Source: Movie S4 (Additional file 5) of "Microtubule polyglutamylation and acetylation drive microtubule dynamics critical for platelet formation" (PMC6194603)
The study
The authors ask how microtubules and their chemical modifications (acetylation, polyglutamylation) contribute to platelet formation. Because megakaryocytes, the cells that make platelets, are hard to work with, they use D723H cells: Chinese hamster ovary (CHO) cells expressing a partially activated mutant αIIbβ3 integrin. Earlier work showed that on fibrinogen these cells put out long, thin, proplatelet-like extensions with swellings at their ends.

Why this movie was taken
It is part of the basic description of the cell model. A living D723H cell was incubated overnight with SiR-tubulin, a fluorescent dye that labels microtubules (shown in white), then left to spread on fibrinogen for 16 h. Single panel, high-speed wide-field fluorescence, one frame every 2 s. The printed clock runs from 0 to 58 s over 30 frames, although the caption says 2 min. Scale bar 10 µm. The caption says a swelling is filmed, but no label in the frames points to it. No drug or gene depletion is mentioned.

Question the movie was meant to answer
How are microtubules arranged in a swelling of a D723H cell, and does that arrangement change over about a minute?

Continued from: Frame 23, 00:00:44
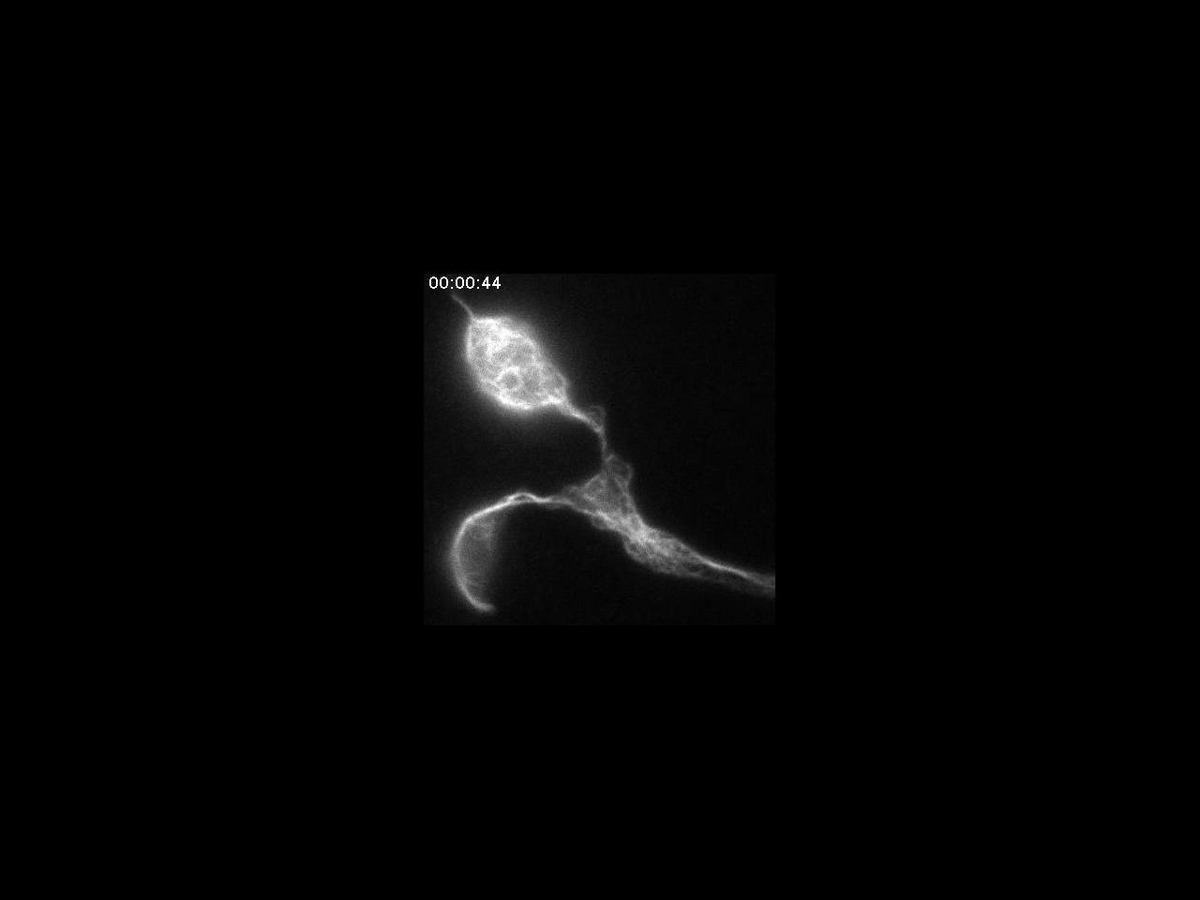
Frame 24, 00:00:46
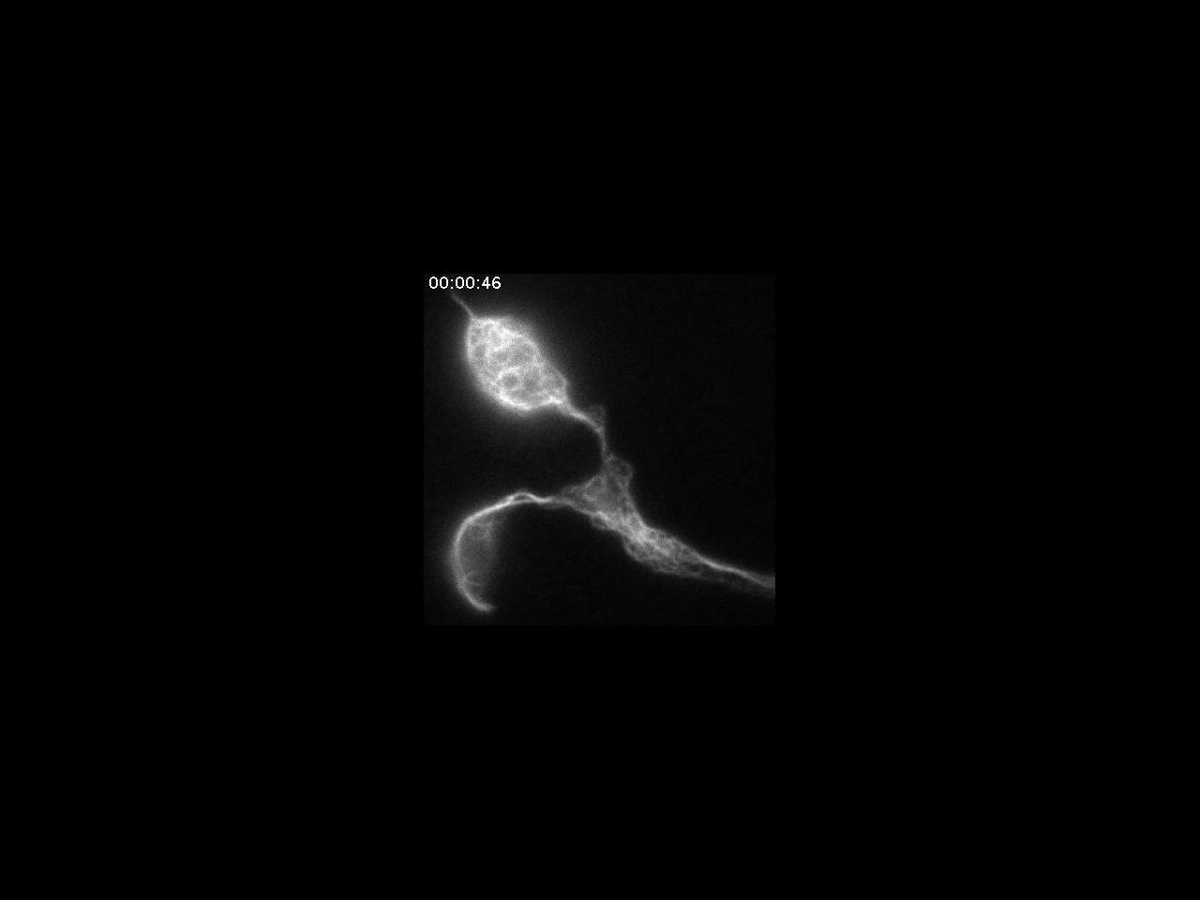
The thin microtubules keep flexing between stable bundles, and the half of the rounded swelling nearer the far process now resolves from bright haze into rounded gaps separated by curved strands. Filaments bending around closely packed organelles could give this layout, but so much detail emerging together within 2 s probably owes something to focus. The persistent ring keeps its place, while its corner toward the edge bundle softens and its deeper rim dims. The drawn-out corner was therefore a passing deformation or a focus effect, whereas the enclosed gap endures.

In the curved swelling, the cross-strands that have reached inward from the edge bundle near its free end since 30 s are at their crispest again. They have now kept nearly the same position for 16 s, so filaments there are probably attached to the edge bundle and flex or drift slightly in focus, rather than forming anew. The neck lobe loses its loop further, and the edge arc remains open.

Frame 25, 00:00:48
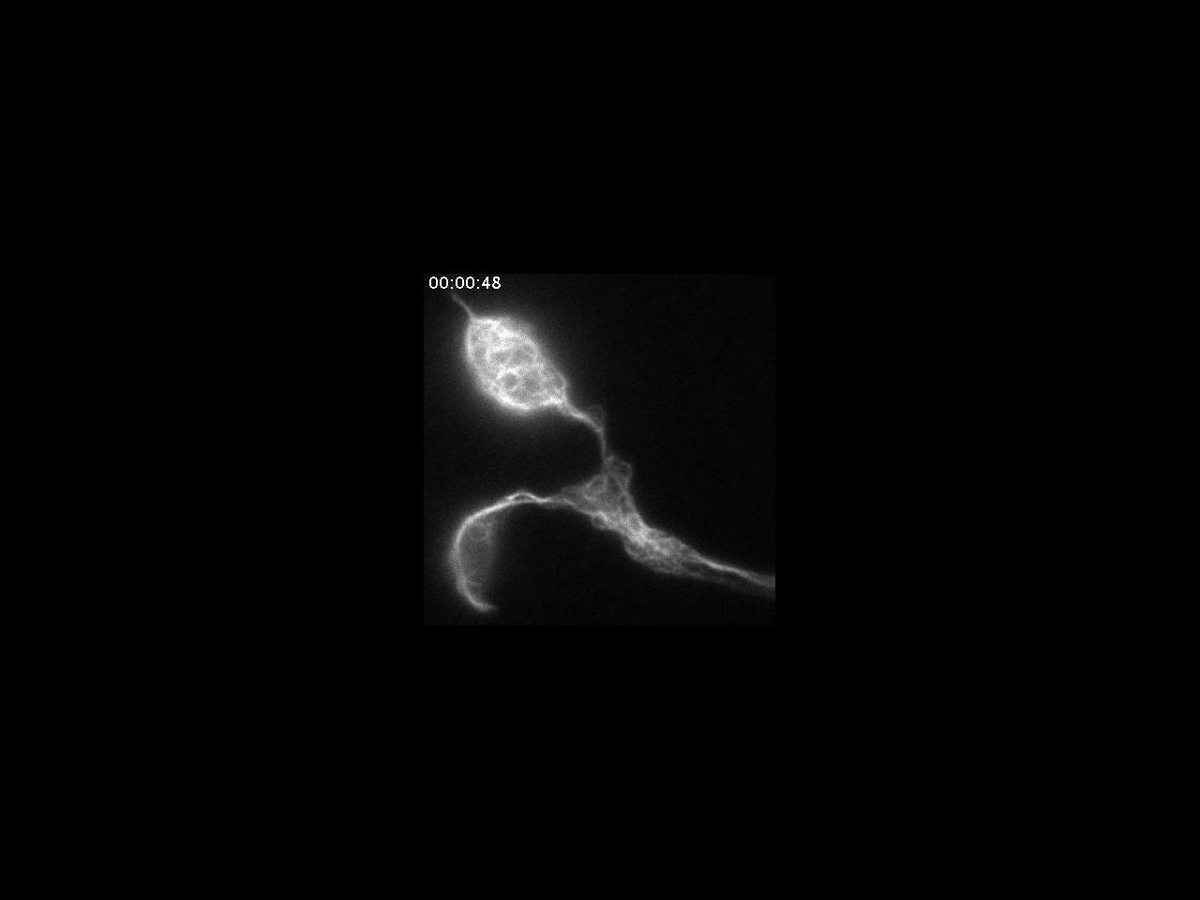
The thin microtubules keep flexing within an unchanged bundle frame, and the rounded swelling now separates short-lived detail from lasting structure. Near the far process, the small rounded gaps of 46 s blur back into bright haze, so much of that detail was probably focus or brief bending. The two broader gaps in mid-swelling remain, as does the persistent ring, whose rim is brighter on the side toward the far process. Openings that outlast the strands around them still fit organelles or vesicles that exclude microtubules, though none is labelled.

At the branch point, the pocket toward the rounded swelling gains a clearer looped outline, and a small ring sharpens on the opposite edge, near the widened shaft. Both were faintly present at 46 s, so filaments already there are probably coming into focus rather than assembling. In the curved swelling, the cross-strands near the free end stay clear beside the edge bundle, the small ring near the neck is still outlined, and the edge arc stays open.

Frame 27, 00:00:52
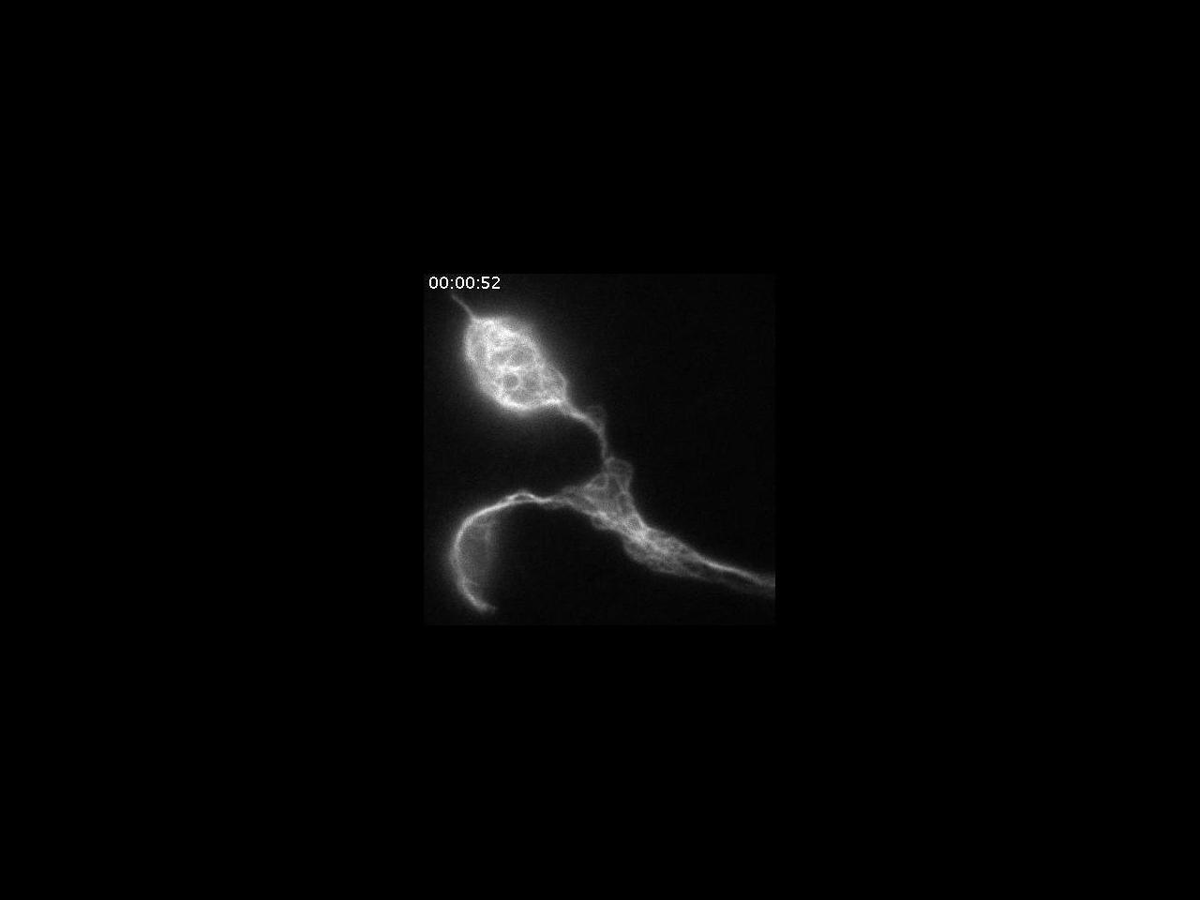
The thin microtubules keep flexing around fixed bundles, and in the rounded swelling the persistent ring now has its smoothest, most complete rim. It rounds up by 50 s and keeps that form at 52 s, while thin curved strands also outline the neighbouring gap. Filaments draped around closely packed organelles or vesicles would look like this. The edge bundle toward the far process blurs as these rims sharpen, however, so a slightly different depth is probably in focus.

At the branch point, a small ring closes again in the pocket toward the curved swelling. This weakens a reading of the 42 s ring as a one-off: filaments probably stay there and bend or drift through focus. The small ring near the widened shaft also holds, beside a dark gap along the outer edge. In the curved swelling, the cross-strands near the free end thin but remain, while the edge bundle's last stretch dims by about a fifth over 46-52 s without its faint end moving. Filaments may be loosening or leaving there, but the bundle also looks wider, so defocus is likely. The arc remains open.

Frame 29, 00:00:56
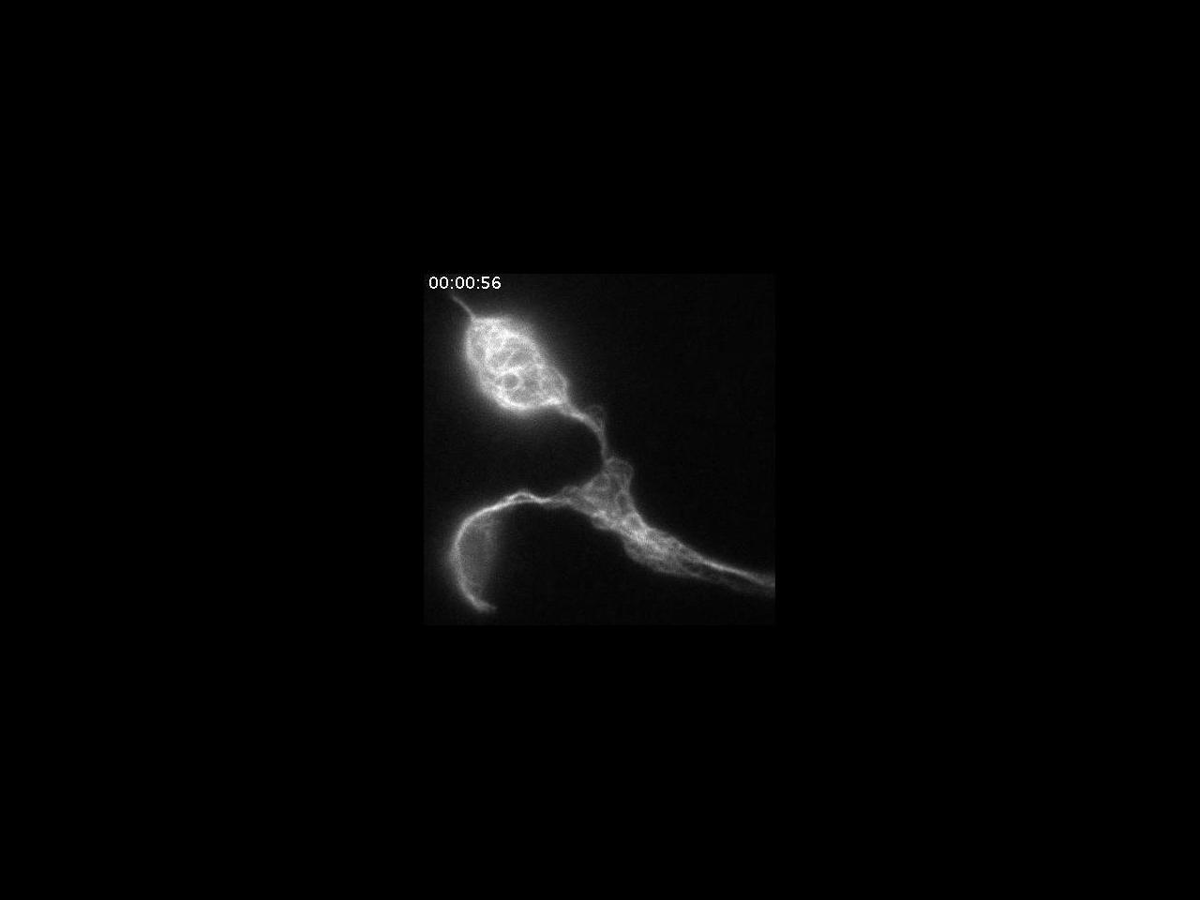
The thin microtubules keep flexing inside the fixed bundle frame, and in the rounded swelling they now draw clearer partitions between lasting gaps. The thin oblique strand between the two broad mid-swelling gaps, already there at 50 s, sharpens by 56 s, and the thick strand separating them from the persistent ring reads as a longer, more continuous line toward the opposite edge. The gaps and the ring hardly move, so filaments are probably being pressed into the narrow spaces between organelles or vesicles. A rounded loop also appears near the far process, where earlier loops were short-lived, so focus may account for part of this.

At the branch point, the small ring in the pocket rounds up at 54 s and softens into a hazy outline by 56 s, while strands complete an oval around the long gap on the outer edge. In the curved swelling, the small ring near the neck loses its outline and the cross-strands weaken. The edge bundle is also broader and dimmer toward its free end, so this swelling is probably leaving focus, though some loosening of filaments is possible. The arc remains open.

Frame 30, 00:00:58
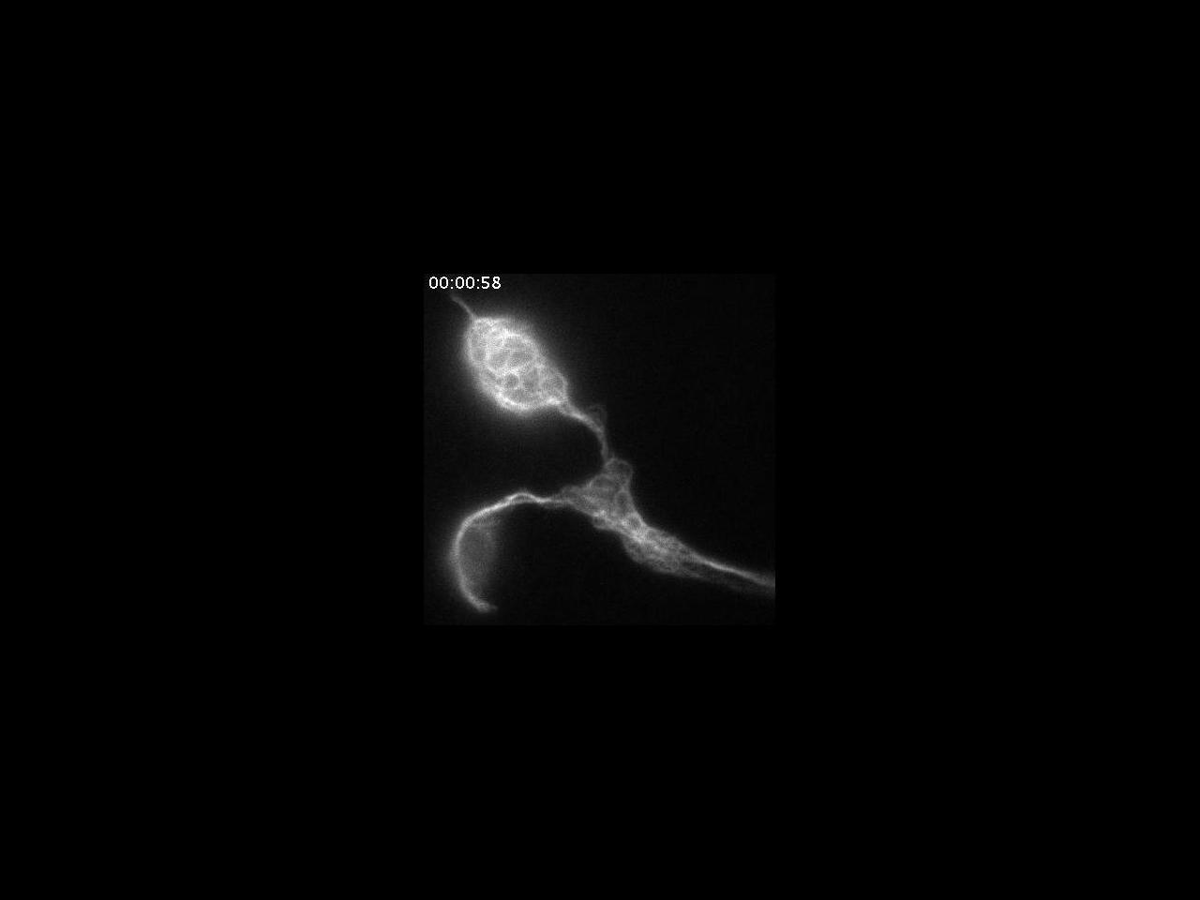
The thin microtubules are still flexing within an unchanged bundle frame as the movie ends. In the rounded swelling, the oblique strand between the broad gaps blurs into a wider band, while another partition sets off a rounded gap beside the edge opposite the thick bundle. The long dividing strand beside the persistent ring also looks less continuous, so its extension at 56 s was probably brief bending or focus. The ring itself stays in place, as filaments held around an organelle might, though none is labelled.

At the branch point, the outline toward the rounded swelling resolves into clear loops, and the oval on the outer edge and the small ring near the widened shaft both keep their rims, so not every loop here is fleeting. In the curved swelling, the cross-strands near the free end can no longer be made out.

Over 58 s, then, thick bundles and several gaps persist while the finer mesh continually changes shape. The curved swelling's edge arc never closes, so this minute shows no marginal-band-like ring forming there, although slower assembly remains possible.

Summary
The D723H cell holds its proplatelet-like arbor on a microtubule frame that was already built when filming began. Thick bundles run through the shafts; one follows the convex edge of the curved swelling as an open arc, while the rounded swelling holds looping bundles and a finer mesh. From 0 to 58 s the main bundles keep nearly the same paths, probably because cross-linking and membrane confinement hold them. The thin microtubules change shape within 2-6 s, yet several of the spaces they surround last much longer. In the rounded swelling, a small gap stays put from about 4 s to the end, and the gap near the far process lengthens from about 1 to 3 µm between 6 and 14 s. In the curved swelling, a small loop near the neck changes outline but persists from about 12 to 52 s, and cross-strands near the free end from 30 to about 52 s. Branch-point loops round up and loosen from 38 s. Bending or motor-driven sliding probably explains much of this, but focus contributes: the curved swelling blurs abruptly between 2 and 4 s and again after about 48 s. I saw no clear bundle growth, swelling formation or ring closure.

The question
The movie answers this partly. The rounded swelling contains peripheral bundles and a mesh of loops around gaps, whereas the curved swelling has one dominant edge bundle with sparse internal strands (clear at 0 s). Over 58 s the coarse arrangement persists while the fine arrangement changes: compare 0, 16, 32, 44 and 58 s. The curved swelling's arc stays open throughout, although fixed D723H cells can carry a microtubule ring at extension tips (PMC7589885). A stable layout need not mean inert polymer: in companion recordings of other swellings, EB3 comets advance at about 0.14 µm/s, close to the average reported in platelets (PMC11285727), and a bleached zone labelled with the same dye regains most of its signal in about 35 s, though dye exchange could add to that. Two-dimensional wide-field images cannot separate every filament movement from focus change, or show polymer growth. The unmarked swelling, and the clock's disagreement with the caption, also limit which structure and what rates we can assign.

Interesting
1. Microtubules surround a gap in the rounded swelling, about 1.5-1.9 µm across from rim to rim, which stays within about 0.4 µm of one spot from 4 to 58 s. They may wrap a lodged organelle or vesicle. I am confident of the persistence, not of the contents. Co-imaging mitochondria, lysosomes and membrane in fast 3D would test this.

2. A thin loop bulges from the shaft just outside the rounded swelling, faint at 0 s and present from 2 to 58 s. A filament may have buckled out of the bundle under motor-driven sliding, or may line a membrane bulge. I am confident of the loop, unsure of its cause. A membrane marker, with and without acute dynein inhibition, would help.

3. The last stretch of the edge arc loses about a fifth of its signal between 44 and 58 s, against about a tenth in the rest of its lower half, while its faint end stays put. Filaments may be loosening or leaving the free end, but the bundle also blurs; confidence is low. Fast z-stacks with photoactivated tubulin marks would distinguish loss and splaying from focus.

